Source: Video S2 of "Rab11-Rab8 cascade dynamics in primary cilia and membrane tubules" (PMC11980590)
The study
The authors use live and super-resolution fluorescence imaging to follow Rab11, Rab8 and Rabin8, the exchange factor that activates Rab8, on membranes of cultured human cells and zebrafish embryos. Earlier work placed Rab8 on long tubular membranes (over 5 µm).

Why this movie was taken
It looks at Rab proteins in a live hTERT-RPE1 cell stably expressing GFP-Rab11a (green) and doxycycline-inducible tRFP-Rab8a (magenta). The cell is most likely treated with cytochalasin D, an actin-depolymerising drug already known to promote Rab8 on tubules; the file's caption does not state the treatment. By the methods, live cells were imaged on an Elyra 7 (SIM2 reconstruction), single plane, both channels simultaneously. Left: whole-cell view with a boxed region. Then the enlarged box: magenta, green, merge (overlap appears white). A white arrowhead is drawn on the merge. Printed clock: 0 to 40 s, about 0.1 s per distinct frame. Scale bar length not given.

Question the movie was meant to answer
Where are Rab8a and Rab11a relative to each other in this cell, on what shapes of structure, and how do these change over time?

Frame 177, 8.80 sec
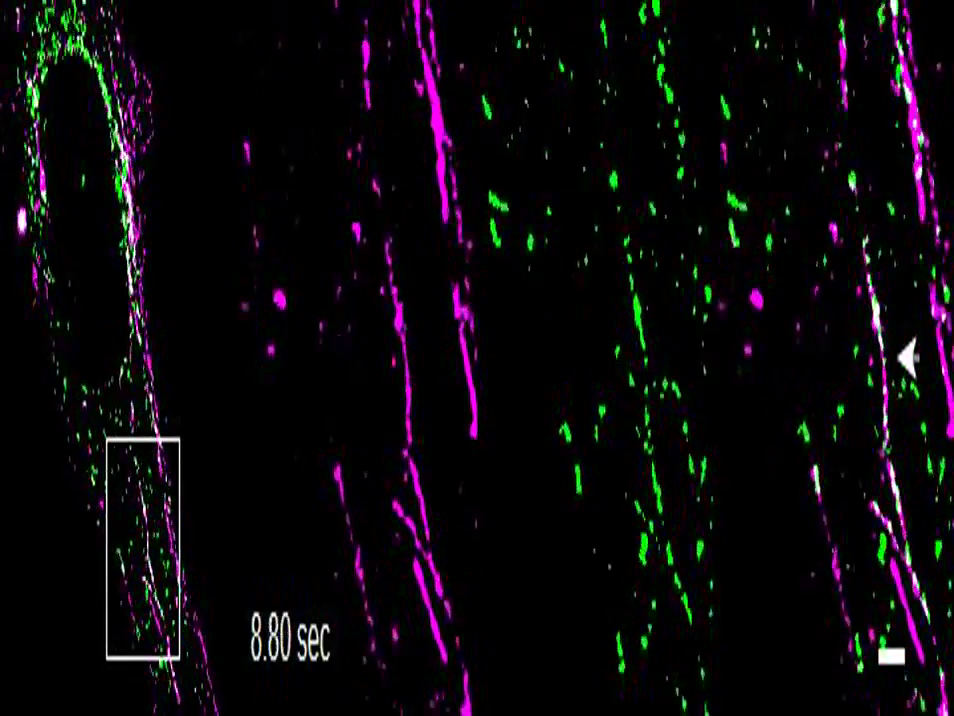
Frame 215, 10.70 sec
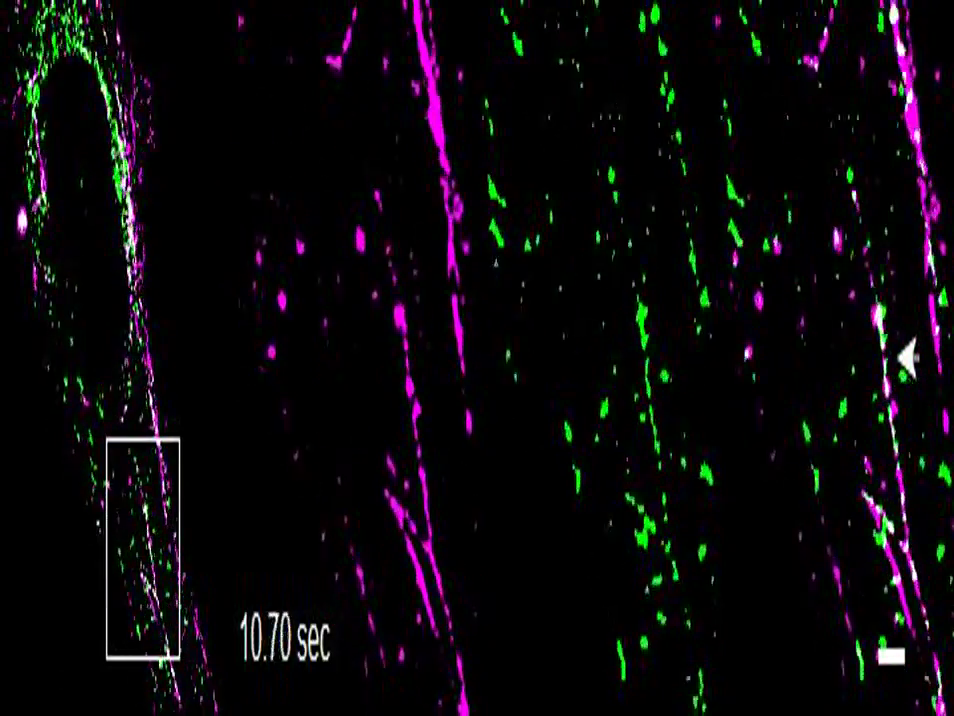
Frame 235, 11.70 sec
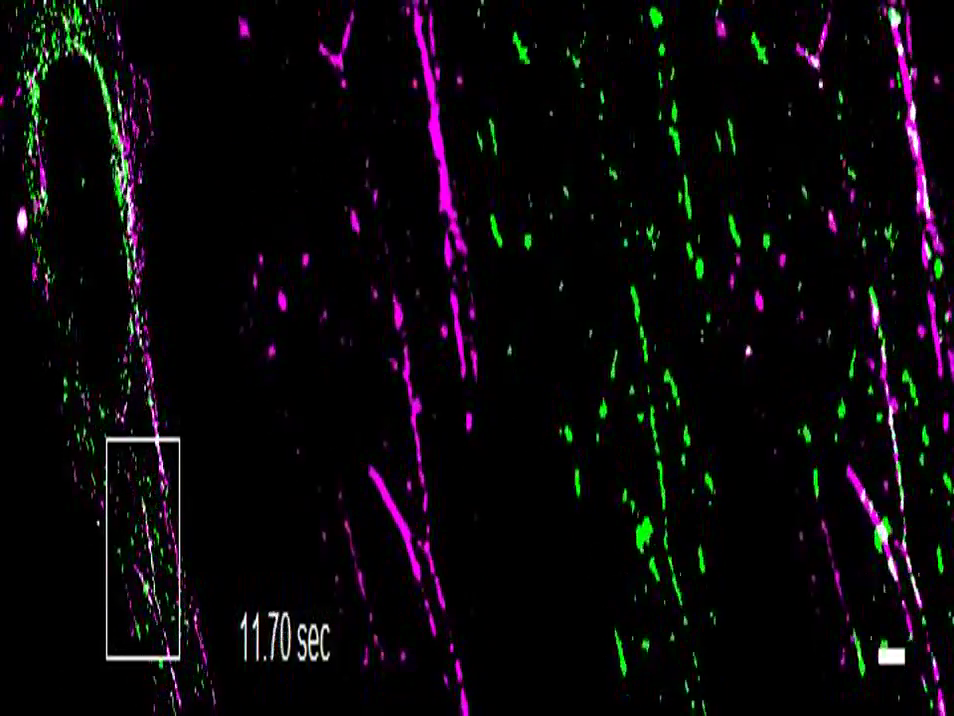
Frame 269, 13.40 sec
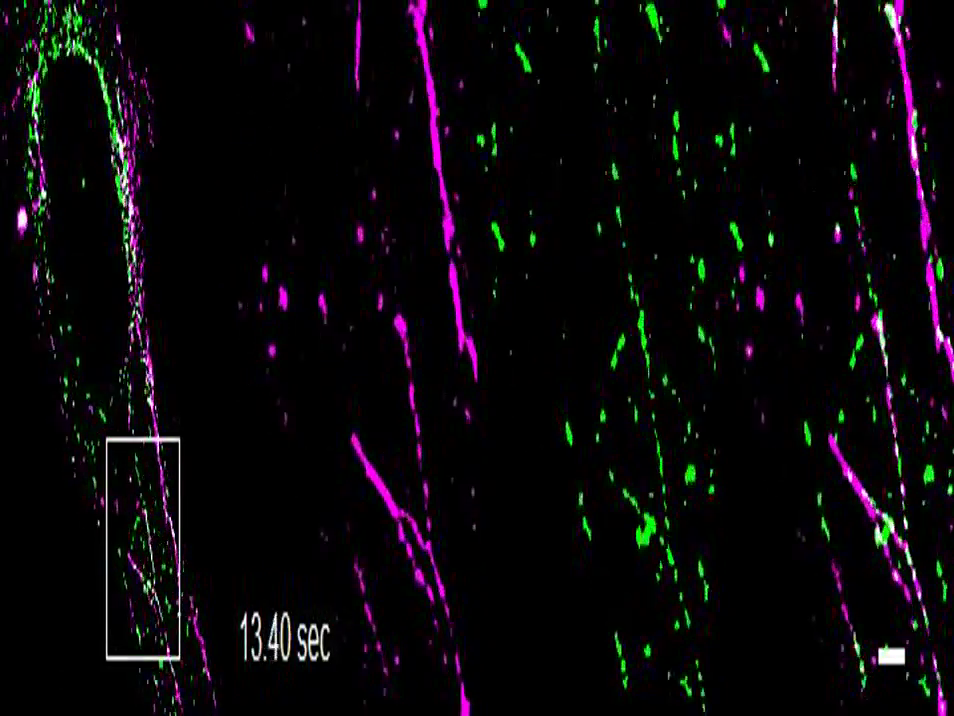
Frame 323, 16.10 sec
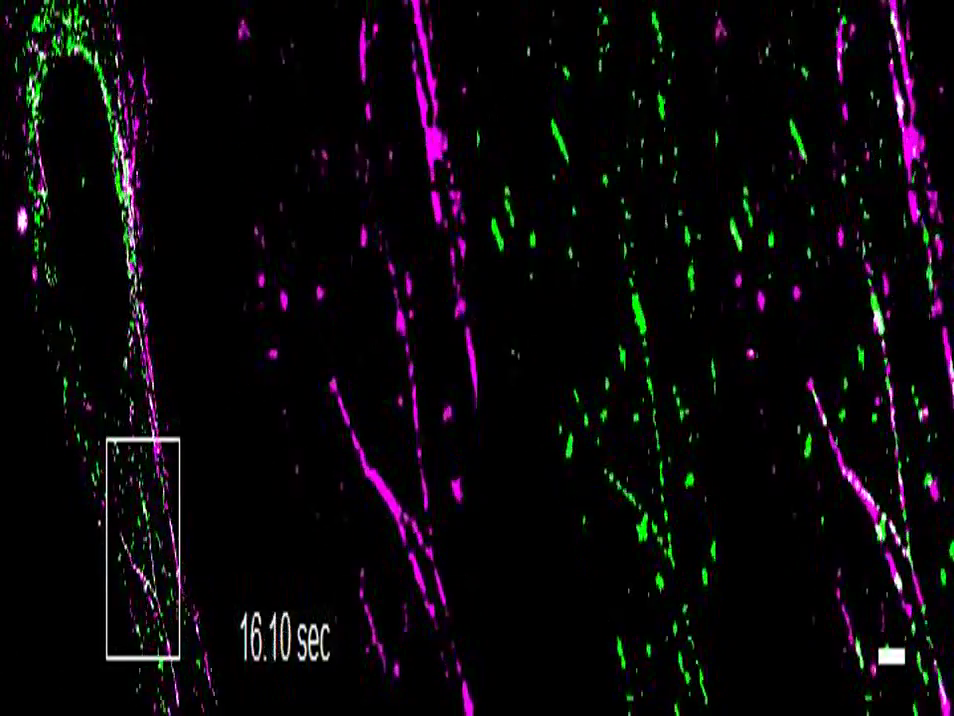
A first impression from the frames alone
A Rab8a branch is built toward the nucleus in two modes: arrival of a preformed rod, then stop-and-go tip extension. Seen: a thick Rab8a rod with almost no Rab11a keeps its length while both ends slide nucleus-ward, then lines up with a short branch at about 11 s. After about 15 s the thick stretch stays almost in place while a thin tip advances in pauses and runs. Established: Rab8 is usually discussed in outward traffic, and most microtubule plus ends in such cells point outward. Inference: growth toward the nucleus needs dynein, a minus-end-directed kinesin, or a locally reversed microtubule. Joining a pre-coated tubule to a branch would be a little-described way to make a long recycling tubule. Fusion and end-to-end alignment are not separated.

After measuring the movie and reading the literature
Two recycling tubules may overlap rather than join
In one cell, a rod-shaped membrane rich in Rab8 but lacking Rab11 slides toward the nucleus and seems to join a growing branch, yet the thick tubule later opens into two strands with different Rab11 content, which suggests the two membranes lay side by side, although brief merging cannot be ruled out.

What cannot be tested comes first: this file has no test of membrane continuity, no microtubule label and no depth. The claim rests on one rod, one branch, one cell.

The first reader saw a Rab8 rod slide toward the nucleus, line up with a branch, and then a tip advance in stops and starts. The pixels agree. The rod is almost still until 7 s; then both ends move together for about 3.5 s at nearly constant length. It carries almost no Rab11 (Rab11/Rab8 0.00-0.03), while the main tubule beside it has 0.42-0.80. A thin Rab11-positive branch leaves the main tubule at about 6.5 s, and rod and branch meet at about 11 s. The tip then alternates slow and fast phases, 0.1-1 scale bar per second.

Did they join? The strongest evidence against lasting merger is that the thick tubule opens into two strands at 29-31.6 s. The lower carries more Rab11 in 20 of 20 selected frames (0.28-0.72 against 0.02-0.17), and in 46 of 51 other two-ridge frames. The difference survives small channel shifts. These are repeated views of one object. Around 12 s Rab8 also runs ahead of Rab11, and Rab8 in the overlap is roughly the sum of rod and thin tubule, though clipping weakens this.

Several results go the other way. If the rod simply kept its identity, the strand left on its old path should lack Rab11; it has 0.27-0.48, between rod and neighbour. Rab11 in the overlap exceeds the simple sum. The thick zone is longer than the rod. Five of 51 frames reverse the order. The automated strand count does not single out the visible split. I therefore hold side-by-side overlap at about 65%, with full or brief fusion at about 20%.

The inward direction is seen; the motor is untested. Inward movement of Rab8a-positive, Rab11-negative tubules along microtubules is already published for macrophages, and Rab8-type tubules are known to depend on microtubules and to be induced by cytochalasin D. The source paper cites this video for dynamic expansion, mentions fusion as a possibility, plots average colocalisation and draws tubules of differing identity; it does not describe this event in what I read. The other movie cannot test it. What remains is a useful example: apparent joining of tubules may be overlap, and needs a continuity test.

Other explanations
(1) Fusion or partial fusion of rod and branch, the first reader's suggestion (about 20%). For: aligned continuous thick line at 11.2-12.4 s, Rab11 later present on the rod's old path, longer thick zone. Against: later opening into Rab11-positive and Rab11-poor strands. Brief fusion followed by fission is not excluded.
(2) One tubule or network with Rab8-rich, Rab11-poor stretches, or a Rab11-poor loop of one membrane (about 10%). For: thick zone moves relative to Rab11 spots. Against: the rod looked free-standing before contact.
(3) Existing tubule tilting into focus, or SIM2 artefact creating the strands (about 5% together). Against: both rod ends translate together; strands persist over consecutive frames with a Rab11 difference that survives small channel shifts. A single plane cannot exclude crossing at different heights.
Direction: nucleus-ward motion is seen; the motor is untested. Microtubule polarity is unknown, so dynein and kinesin on an oppositely oriented track cannot be separated.

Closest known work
Nearest: PMC8203412 (opened by passage). In RAW264 macrophages Rab10/Rab8a-positive, Rab11-negative tubules move centripetally along microtubules, disturbed by nocodazole. Same: inward-moving Rab8a-positive, Rab11-negative tubule. Differs: macropinocytic origin, other cell type, no contact with a Rab11 tubule in the passages read.
PMC7199855 (opened by passage): Rab8/Rab10/GRAF/WDR44 tubules in HeLa, microtubule-dependent, induced by cytochalasin D, with changing and contiguous protein segments on one tubule; 5-s snapshots.
PMC6347608 (opened by passage): microtubule-guided PACSIN/EHD1 tubules in RPE1.
PMC11980590 (source): average colocalisation changes.
PMC9081326 and PMC8113518: search openings only.
What is left as new: one example of a Rab8-only rod meeting a Rab8/Rab11 branch, with strands of different Rab11 content visible later.

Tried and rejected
The automated two-strand fraction was not discriminating (0.06-0.22 at most times before 36 s). The base-loop test, which simple identity retention predicts to be Rab11-free on the rod's old path, came out intermediate and partly against my reading. The 18.3-18.9 s detections were not counted as splits, because the images show a spur. The apparent Rab11 front at 13-14.5 s was set aside, as a static Rab11 spot lies at path 410-420. The single thin-branch value before contact was unused: one time bin near the Rab11 spot. Spot speeds are not claimed (tracks jump). No micrometre speeds, since bar length is unknown. Literature: ten title/abstract searches only.

